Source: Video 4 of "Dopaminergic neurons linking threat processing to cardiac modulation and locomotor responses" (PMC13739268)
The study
The authors record heartbeat and behaviour together in tethered adult Drosophila, apply air puffs as a mechanical threat, and manipulate dopaminergic neurons in the brain to test their part in the responses.

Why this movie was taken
It tests activation of DA-WED neurons (two pairs of brain dopaminergic neurons) without an air puff. These neurons express CsChrimson, a red-light-gated cation channel; a 1 s pulse of 617 nm light is aimed at the head. The fly is presumably retinal-fed (the required co-factor), but the caption does not say. Its back is glued to a coverslip and it stands on an 8 mm air-supported ball. Top panel: infrared view through the intact dorsal cuticle, aimed at the conical chamber, the heart chamber nearest the thorax; structures are not labelled. Bottom panel: infrared view of the fly's right side; blue dots and lines are automatically tracked body parts. Both cameras ran at 70 Hz; playback is 0.25 of the original speed. No clock or scale bar is visible in the two frames seen; light timing within the clip is not stated.

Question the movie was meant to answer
Do heartbeat or behaviour change when DA-WED neurons are activated by light, and if so how and when?

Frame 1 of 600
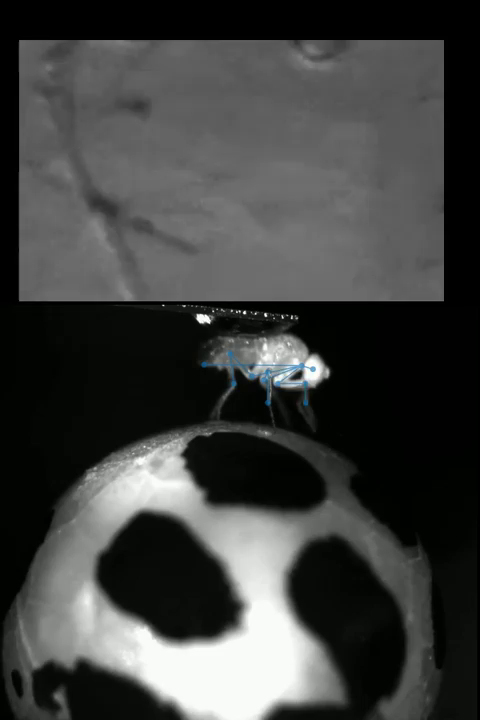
The fly's open circulation is driven by a tubular dorsal heart, whose muscular wall contracts in waves and moves hemolymph between abdomen, thorax and head. In adult Drosophila the beat is myogenic, but nerves and hormones adjust it, and pumping alternates between headward and rearward directions. The conical chamber, nearest the thorax, is where that flow passes to or from the front of the body.

The experiment asks whether two pairs of dopaminergic brain neurons can command this pump, the legs, or both. Red light should open CsChrimson, let cations in and make the DA-WED neurons fire, presumably releasing dopamine onto brain circuits. With no air puff, any response time-locked to the light would have to start without the mechanical threat, although the fly may also see or sense the light itself.

At this moment the fly stands on its middle and hind legs, with its forelegs drawn together below the head and their tips off the ball. That could be grooming, but one frame cannot tell. Through the cuticle, dark branching strands are probably tracheae, the air tubes, which can be tugged by the beating heart; the heart wall itself is hard to make out. Beat rate, pumping direction and walking cannot be read yet, and no light label is shown, so this is only a provisional baseline.

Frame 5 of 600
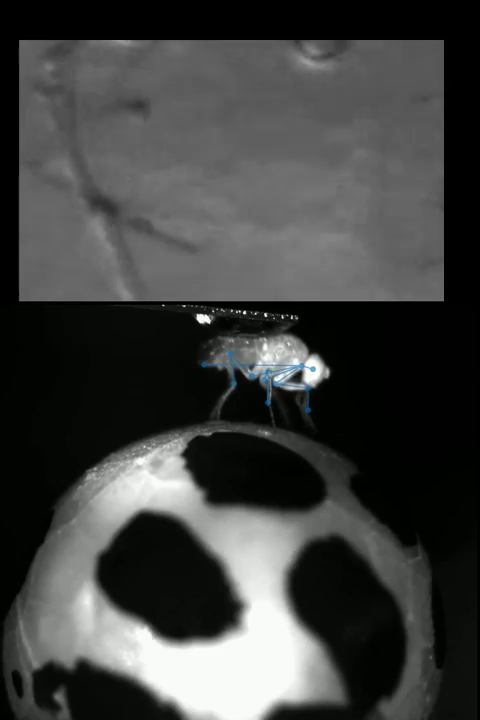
The fly stands still on its middle and hind legs while its forelegs begin to shift against each other. The ball has not turned, so no leg is propelling it. The two lower foreleg segments, crossed at first, slide and change angle with their tips off the ball, so the small drop of the tracked points reflects a real foreleg movement. Rubbing the forelegs together, a common grooming action, would do this.

Each side-camera image is held for about two movie frames; at 70 Hz that puts a movie frame at about 8 ms, so only about 30 ms has passed. Adult fly hearts beat several times per second, so this covers just part of one cycle. The probable tracheae stay in place and no wall moves inward, so no contraction is seen. A heart resting between contractions would look like this, and the stillness says nothing yet about the DA-WED neurons.

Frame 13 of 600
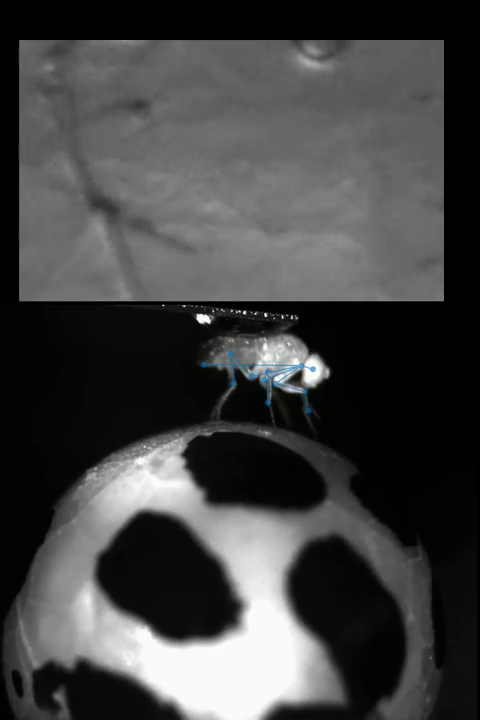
The fly keeps standing while its forelegs rub or cross in front of it, and its heart stays relaxed. The ball does not turn and the middle and hind legs hold, so the fly is not walking. Both forelegs swing forward from under the head, and their tips cross just ahead of it without reaching the ball. That fits foreleg rubbing, a grooming movement, better than a step.

Under the cuticle, the walls of the probable conical chamber creep outward a little and a shallow notch sharpens along one edge, while the tracheae and cuticle landmarks stay in place. Slow widening without any inward stroke suggests a chamber still filling between beats. About 65 ms (near 8 ms per movie frame) is too short to say whether this is an ordinary interval or a longer pause. Nothing ties either change to DA-WED firing.

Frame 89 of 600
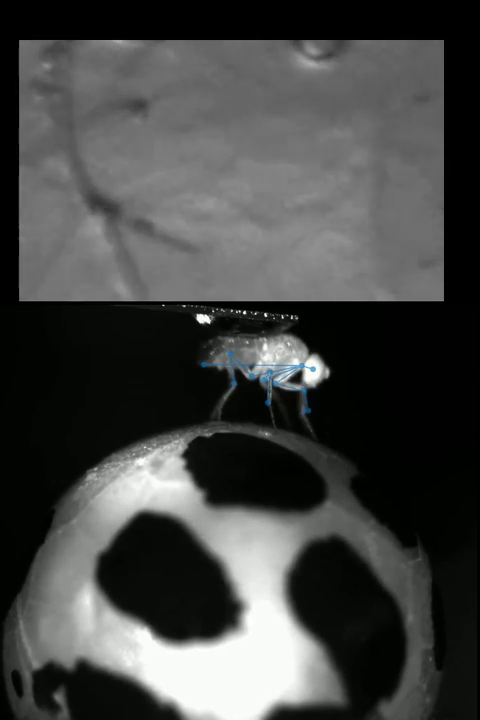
The heart ends a long relaxed hold and then beats four times. The chamber had not contracted since the clip began, at least 0.2 s; then both walls jerk inward, and they do so three more times, at intervals of about 21, 17 and 13 movie frames (roughly 170, 140 and 105 ms). A pale arched border marks one wall: it appears abruptly as the walls start inward and is lost as the chamber refills, so the clear arch goes with contraction. The panel's overall brightness also swings, but the opposed inward movement of two walls, with cuticle landmarks fixed, cannot come from that. The heart can therefore pause and beat unevenly without the light.

The fly holds its forelegs stretched ahead for about 0.2 s, then draws them in and works them against each other under the head, mostly off the ball. The other legs hold and the ball does not turn. This looks like grooming rather than attempted walking.

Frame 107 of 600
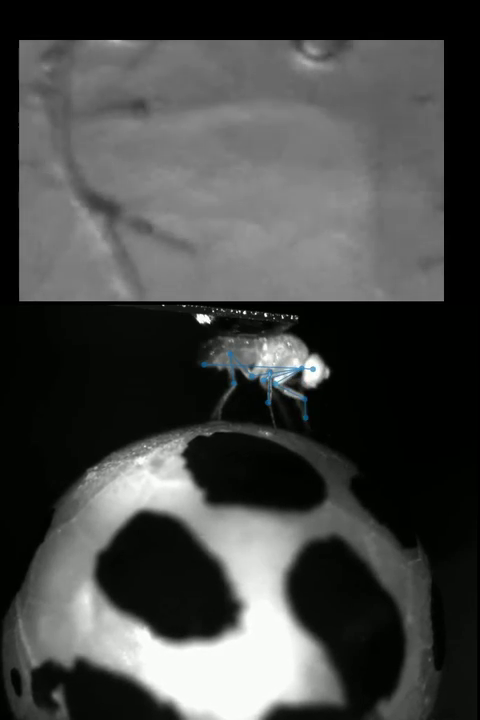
The heart contracts twice, about 13 movie frames apart, giving roughly 9 beats per second at about 8 ms per frame. Each beat begins with the arched border appearing and moving inward as the opposite wall moves to meet it; the border is then lost as the chamber refills. The rapid onset is therefore the muscle contracting, not the chamber filling. OCT recordings of Drosophila report about 4 to 6 beats per second [PMC6447591], so this fly's heart is fast, or the frame timing is off.

The fly keeps working its forelegs together, raising and lowering a femur, while the other legs hold and the ball stays essentially still. Beating continues through this small movement; one interval cannot show a rate change or a DA-WED effect.

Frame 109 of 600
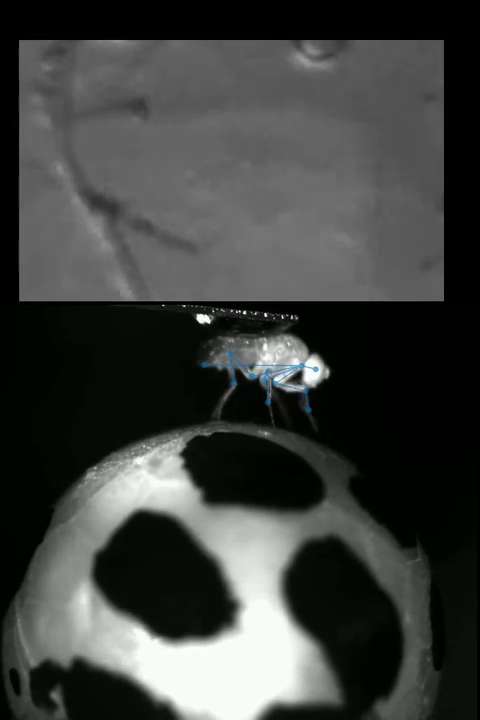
The fly gives the ball a small twitch but does not start walking. As a foreleg femur is raised and its lower segment swings ahead, the ball turns less than a degree, its near face shifting toward the tail. Rotation about a vertical axis means a slight turn to the left, or a nudge from a foreleg; forward stepping would roll the ball's top rearward, which it does not visibly do.

Beneath the cuticle, the heart has just begun a contraction, yet the arched border of the probable conical chamber loses most of its contrast within about 16 ms. The whole heart view dims in the same step, including cuticle well outside the chamber, so the fade is mostly a change in exposure or lighting and says little about the wall. Nothing here indicates an altered beat or DA-WED activation.

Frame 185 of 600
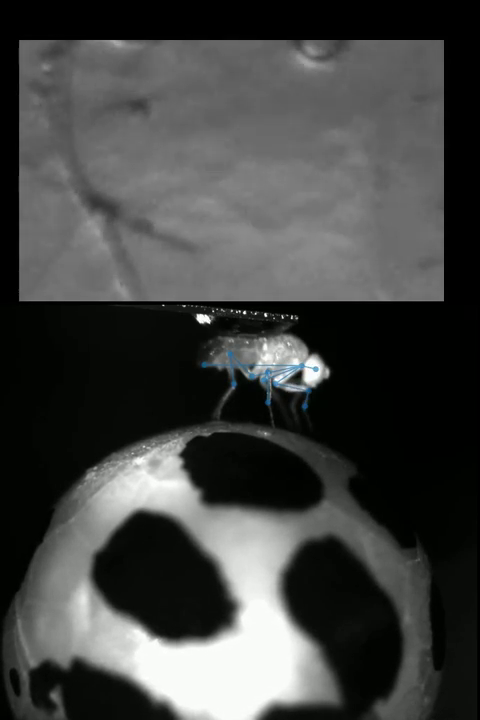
The fly does not begin walking: the ball moves by less than half a degree over about 0.6 s while the middle and hind legs hold their stance. The forelegs stay busy, stretched ahead at first and then drawn back and worked against each other under the head, consistent with more grooming.

The heart beats five times in a steady rhythm. Both walls of the probable conical chamber move inward at intervals of about 13 movie frames, lengthening to about 15 at the last, or roughly 9 beats per second. This is more regular than the uneven beats soon after the opening pause. The arched border fades as the chamber refills and returns at each contraction, so its absence at the end is simply the filling phase. No light is signalled, so this is the best baseline for judging any later slowing.

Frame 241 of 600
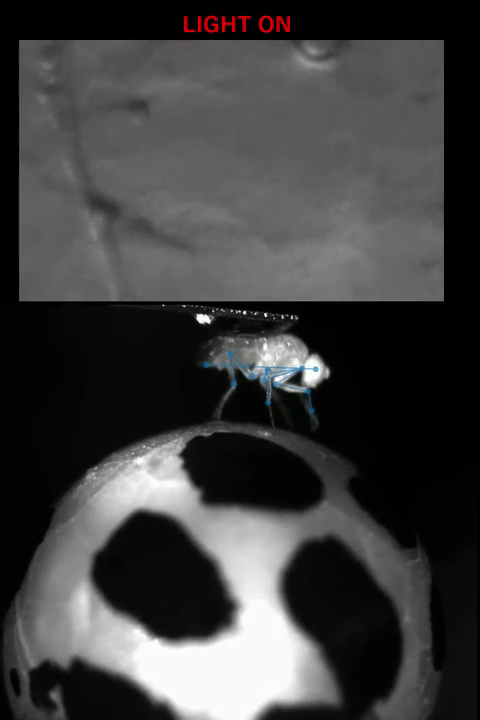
The heart slips into a widely dilated state just before the light is signalled. It first beats four more times at about 11 to 15 movie frame intervals. After the last contraction, about 13 frames before the end, the chamber begins to refill roughly on schedule. About six frames (50 ms) before the end, its walls move outward farther than in any earlier filling and stay there, while the lower trachea swings to a steeper angle and cuticle landmarks hold. Because this precedes the light label, DA-WED firing probably did not start it; a shift of the abdomen or a spontaneous change of pumping state could. The heart and side views refresh at different rates, so their alignment is not certain.

The label appears only in the final frame, and the side view has not brightened yet. Until then the fly rubs its forelegs together rhythmically, tips off the ball, while the other legs hold and the ball stays still. The fly is therefore grooming, not walking, when the stimulus arrives.

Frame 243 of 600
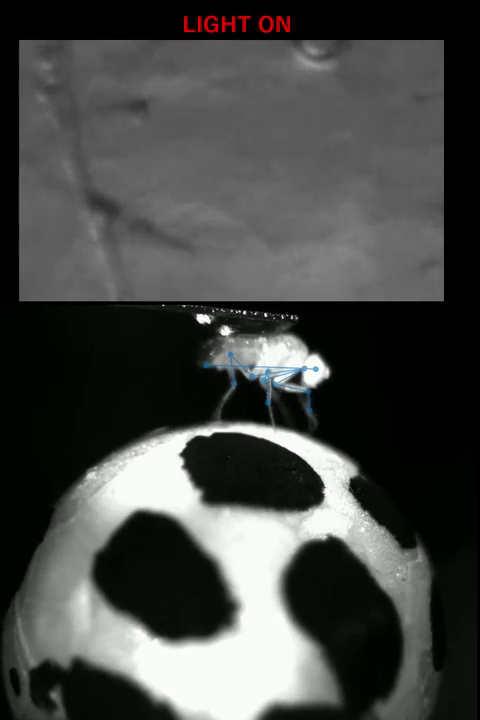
The activating light reaches the fly now. In a single step, one frame after the label, the head, thorax and top of the ball brighten sharply and stay bright, as expected if light aimed at the head spills past it. CsChrimson in the DA-WED neurons has had under about 20 ms to respond, enough perhaps for first spikes but probably too little for dopamine to alter downstream circuits.

The heart stays dilated. At its recent rhythm the next contraction was due about now, yet the walls are still easing outward. The delay coincides with the light, but the extra widening began before it and the heart also paused early in the clip, so a DA-WED effect cannot be claimed. The forelegs are still held together, the other legs keep their stance and the ball does not turn; the small shift of tracked points near the head probably reflects the brightening.

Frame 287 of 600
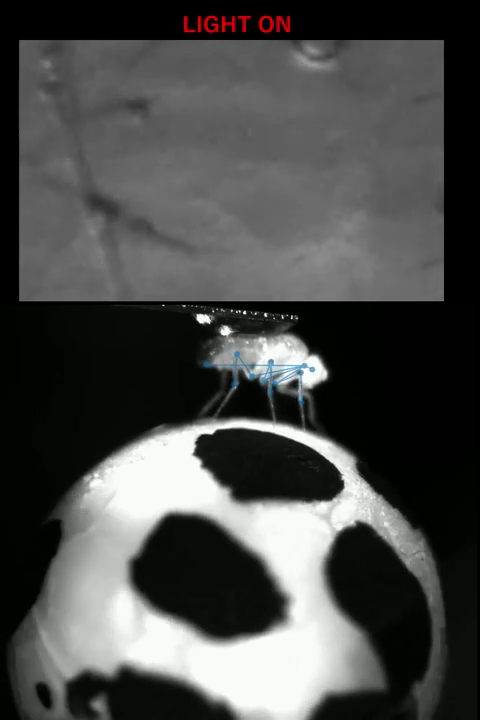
The fly changes from grooming to walking during the first third of a second of light. Within about 65 ms its forelegs part and one reaches ahead; by about 0.12 s the right foreleg is down on the ball and bearing a stance. The ball first rolls about 0.2 s after light onset, a degree or two forward, and then turns about 14 degrees with its near face moving toward the head as the other foreleg steps. The fly is therefore steering to its right with a small forward component. This lag leaves time for DA-WED spikes and dopamine to recruit walking circuits, but a visual reaction to the light or a spontaneous switch could look the same.

The heart also shows a long pause. The chamber stays dilated for about the first 10 frames of light, then contracts roughly 25 movie frames (0.2 s) after its previous beat, nearly twice the earlier interval. Two more beats follow about 14 to 15 frames apart. The hold began as the light came on, too early to be a clear DA-WED effect, and a similar hold occurred at the start of the clip.

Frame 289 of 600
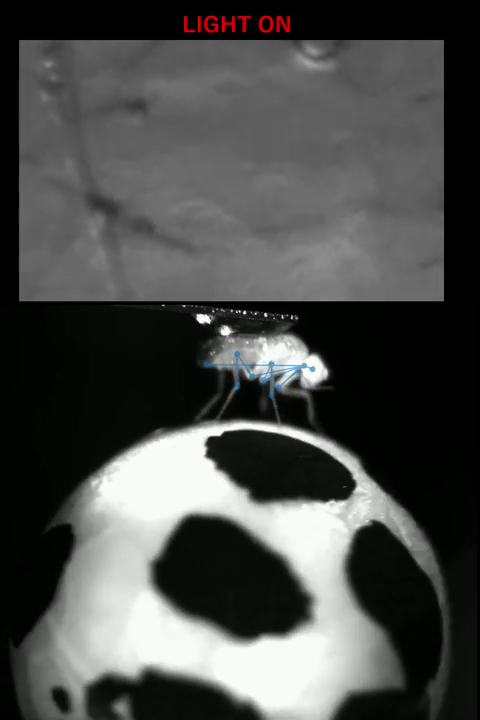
The fly keeps turning to its right and is now stepping, about 0.4 s into the light pulse. The ball turns about 7 degrees in one side-camera step, its near face moving toward the head and the pattern near its top less, as expected for rotation around a mostly vertical axis. The right foreleg leaves the surface and extends ahead of the head while the other foreleg stays down. A dim limb, possibly the left middle leg, also appears raised beneath the body. Lifting these two together would fit the alternating tripod of fly walking, but one step cannot establish a gait.

All this motion occurs in the first frame step; legs and ball then look unchanged because the side-camera image is repeated, not because the fly stopped.

The walls of the probable conical chamber move outward as the pale arch sharpens, so the heart is refilling between beats. About 16 ms cannot reveal a rate change, and DA-WED firing remains only one possible cause of the turn.

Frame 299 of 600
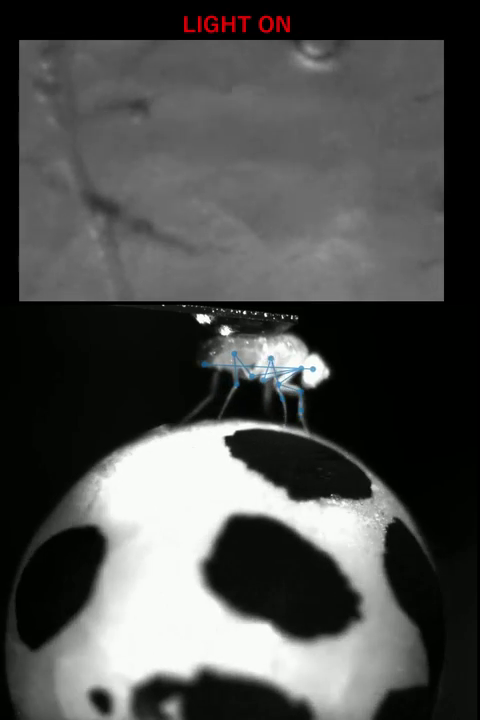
The fly drives another burst of turning to its right, then slows, about 0.45 s into the light pulse. The raised right foreleg swings down and back and lands about 30 ms into the interval. The ball's near face keeps moving toward the head, about 14 degrees in all, and then eases while the foreleg stays planted and one hind leg is left stretched farther back. Landing probably begins a shared push by the stance legs. With little movement near the ball's top and almost no forward roll, this is steering rather than a straight escape run.

The heart contracts once, both walls of the probable conical chamber moving inward midway through the interval. This comes about 14 movie frames after the previous beat, close to the rhythm before the light. The heart is therefore beating normally while the fly turns; DA-WED firing, vision of the light and spontaneous walking all remain possible causes of the turn.

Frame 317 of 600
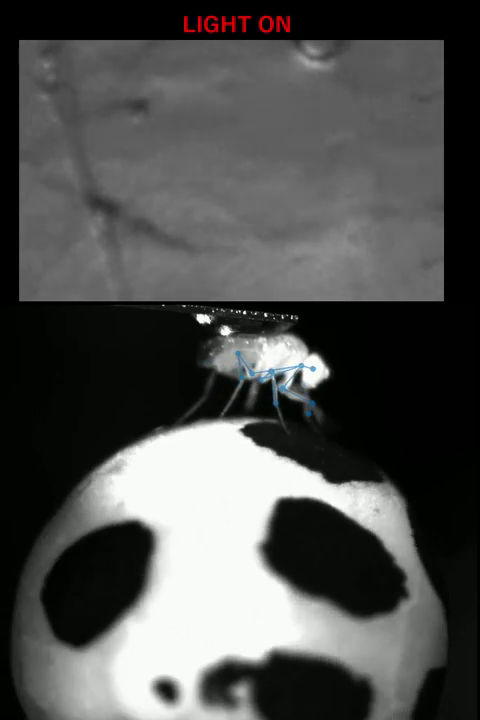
The fly pauses between steps, then turns right again while the light stays on. The right middle leg swings and lands within about 70 ms as the ball slows almost to a halt. The right foreleg then lifts and folds under the head while the middle leg stays planted, and the ball turns about 11 degrees in the last 25 ms or so. Neighbouring legs swinging in turn fits coordinated walking. The ball's near face also rises slightly, suggesting some sideways stepping.

The light has now been on for about 0.6 s. As the ball turns, a dark patch moves under the forelegs and makes its top look dimmer, but the thorax and head stay brightly lit, so the DA-WED neurons are still being driven.

The heart contracts once, about 13 movie frames after its previous beat, and the chamber is widening again at the end. That matches the pre-light rhythm, so turning this hard has not yet slowed the heart.

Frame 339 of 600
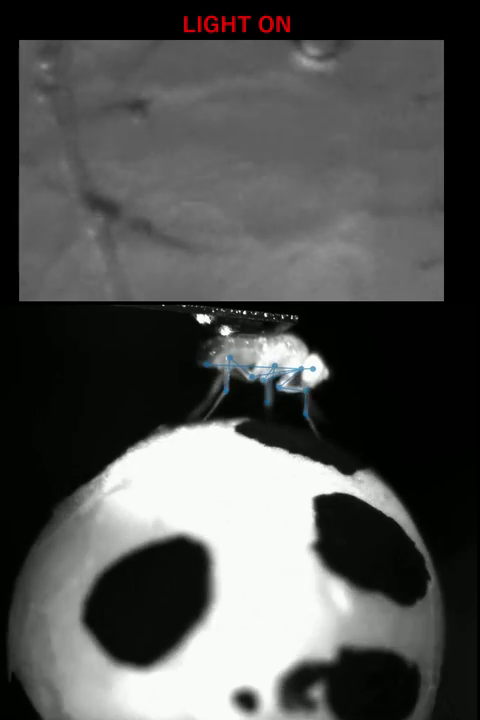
The heart skips a beat's worth of time while the fly keeps turning in the light. After its last contraction the probable conical chamber refills and then stays widely dilated, its walls still easing outward. It contracts only about 24 movie frames (0.2 s) after the previous beat, where the four intervals before were 13 to 15. This pause falls well inside the pulse, about 0.6 to 0.75 s after onset, late enough for a DA-WED effect. Walking itself, or a spontaneous pause like the one early in the clip, could also cause it, and one pause cannot decide.

The fly pushes right in separate bouts. The folded right foreleg lands within about 25 ms while the ball's near face moves quickly toward the head. One hind leg then swings as the turn slows, and the ball creeps for about 100 ms before a new push begins at the end. By then the right middle leg is lifted while the foreleg remains planted. Mostly vertical-axis rotation, with a few degrees of forward roll, still favours steering over a straight run.

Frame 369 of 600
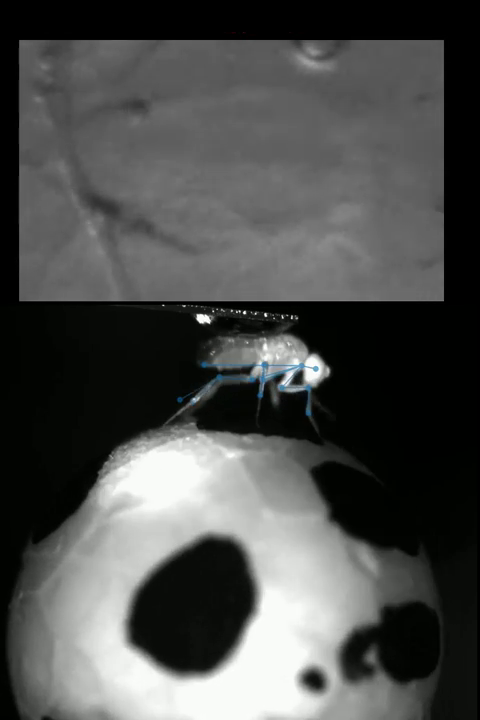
The fly pauses its right turn and steps mainly forward as the pulse finishes. The ball's near face swings headward about 13 degrees over the first 50 ms and nearly stops. The ball's top then slides rearward while its lower pattern creeps headward, about 15 degrees of the rotation produced when stance legs push back. The forelegs reach ahead in turn, the right middle leg lands early and the right hind leg stretches back. DA-WED activity could promote this walking, but a visual response or self-sustaining leg rhythm could too.

The label and the stray light on fly and ball vanish together in the last few frames. The light has lasted about 124 movie frames, which fits a 1 s pulse at about 8 ms per frame.

The heart beats again after its pause: the chamber contracts twice, about 12 and then 17 movie frames after the beats before. The rhythm is uneven, but no gap matches the earlier pause.

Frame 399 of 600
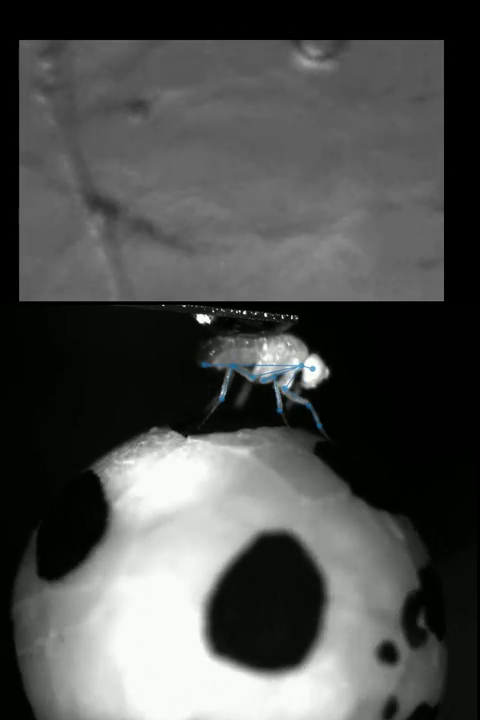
The fly keeps walking for about 0.27 s after the light ends (using 8 ms per frame), so its stepping outlasts direct CsChrimson activation. The right hind leg, stretched back before, swings forward within the first 40 ms. Turning then stops for about 120 ms while the ball still rolls several degrees as in forward walking. The other hind leg stays stretched back, then lifts and comes forward. The right middle leg repositions and the right foreleg reaches ahead by the end. This rear-to-front order on the right fits the stepping wave known in walking insects.

The ball's near face then speeds toward the head over the last 80 ms, so the fly resumes its right turn. Lingering dopamine, a reaction to light offset or self-sustaining leg circuits could each maintain this.

The heart contracts twice, at intervals of about 13 and 14 movie frames, close to the steady pre-light rhythm. The end of the light brings no immediate pause.

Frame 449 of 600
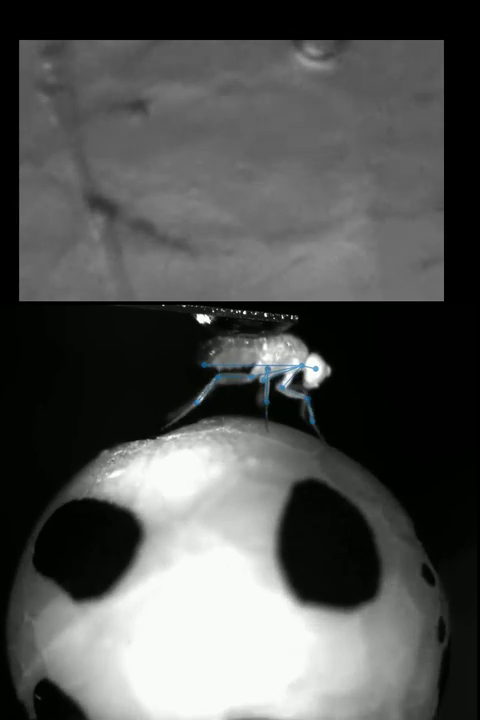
The fly is still walking about 0.65 s after the light ended, but its right turn is weakening into slower, more forward stepping. The ball's near face moves headward for the first 130 ms or so, hesitates or slips slightly back, advances again, then moves little over most of the last 140 ms. The pattern below the head also climbs while the pattern toward the tail sinks, as expected when stance legs push the ball's top rearward. The right hind leg ends stretched well back, consistent with propulsion, while the foreleg lifts and replants about twice and the middle leg lifts and replants once about midway.

This outlasts CsChrimson closure, so fading dopamine modulation or leg circuits running down after any trigger could explain it.

The heart beats more slowly: the chamber contracts three times, about 18, 17 and 15 movie frames after the beats before, against 13 to 14 in the steady stretch before the light. That is roughly 7 to 8 beats per second rather than 9. The beats soon after the opening pause were about as slow, so this could be ordinary drift, an effect of walking, or delayed cardiac slowing by DA-WED activity.

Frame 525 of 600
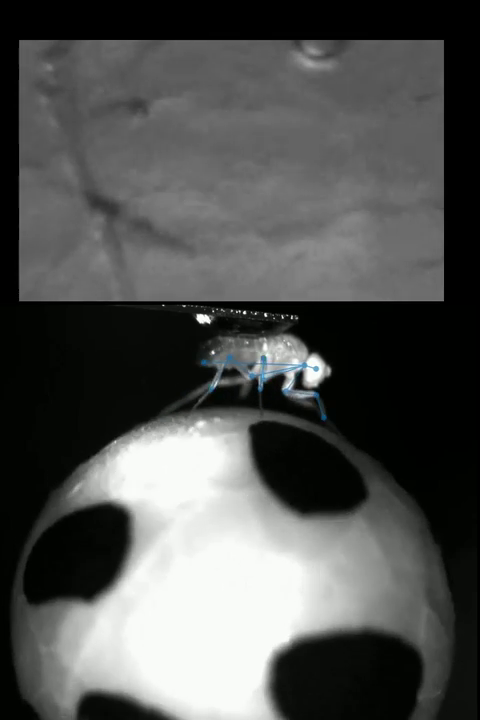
The fly is still walking about 1.25 s after the light ended (using 8 ms per frame), and its steady right turn has given way to forward walking with repeated changes of direction. After a last right turn of about 10 degrees, it drifts left and then snaps left by about 19 degrees within roughly 75 ms. It swings back right, left again over about 100 ms, and right over the last 100 ms. Between swings the ball's top rolls rearward while its front climbs, some 20 degrees in all, as when stance legs push back; during the sharp left turn it briefly rolls the other way. The right hind leg swings forward early and again near the end, stretching back between; the right foreleg lifts, then reaches ahead.

Changing direction this long after CsChrimson should have closed suggests ongoing leg and steering circuits rather than a fixed turn command, though lingering dopamine could keep the fly active.

The heart contracts five times at about 14 to 18 movie frame intervals, roughly 8 beats per second. It remains slower than in the steady stretch before the light, without a distinct pause.

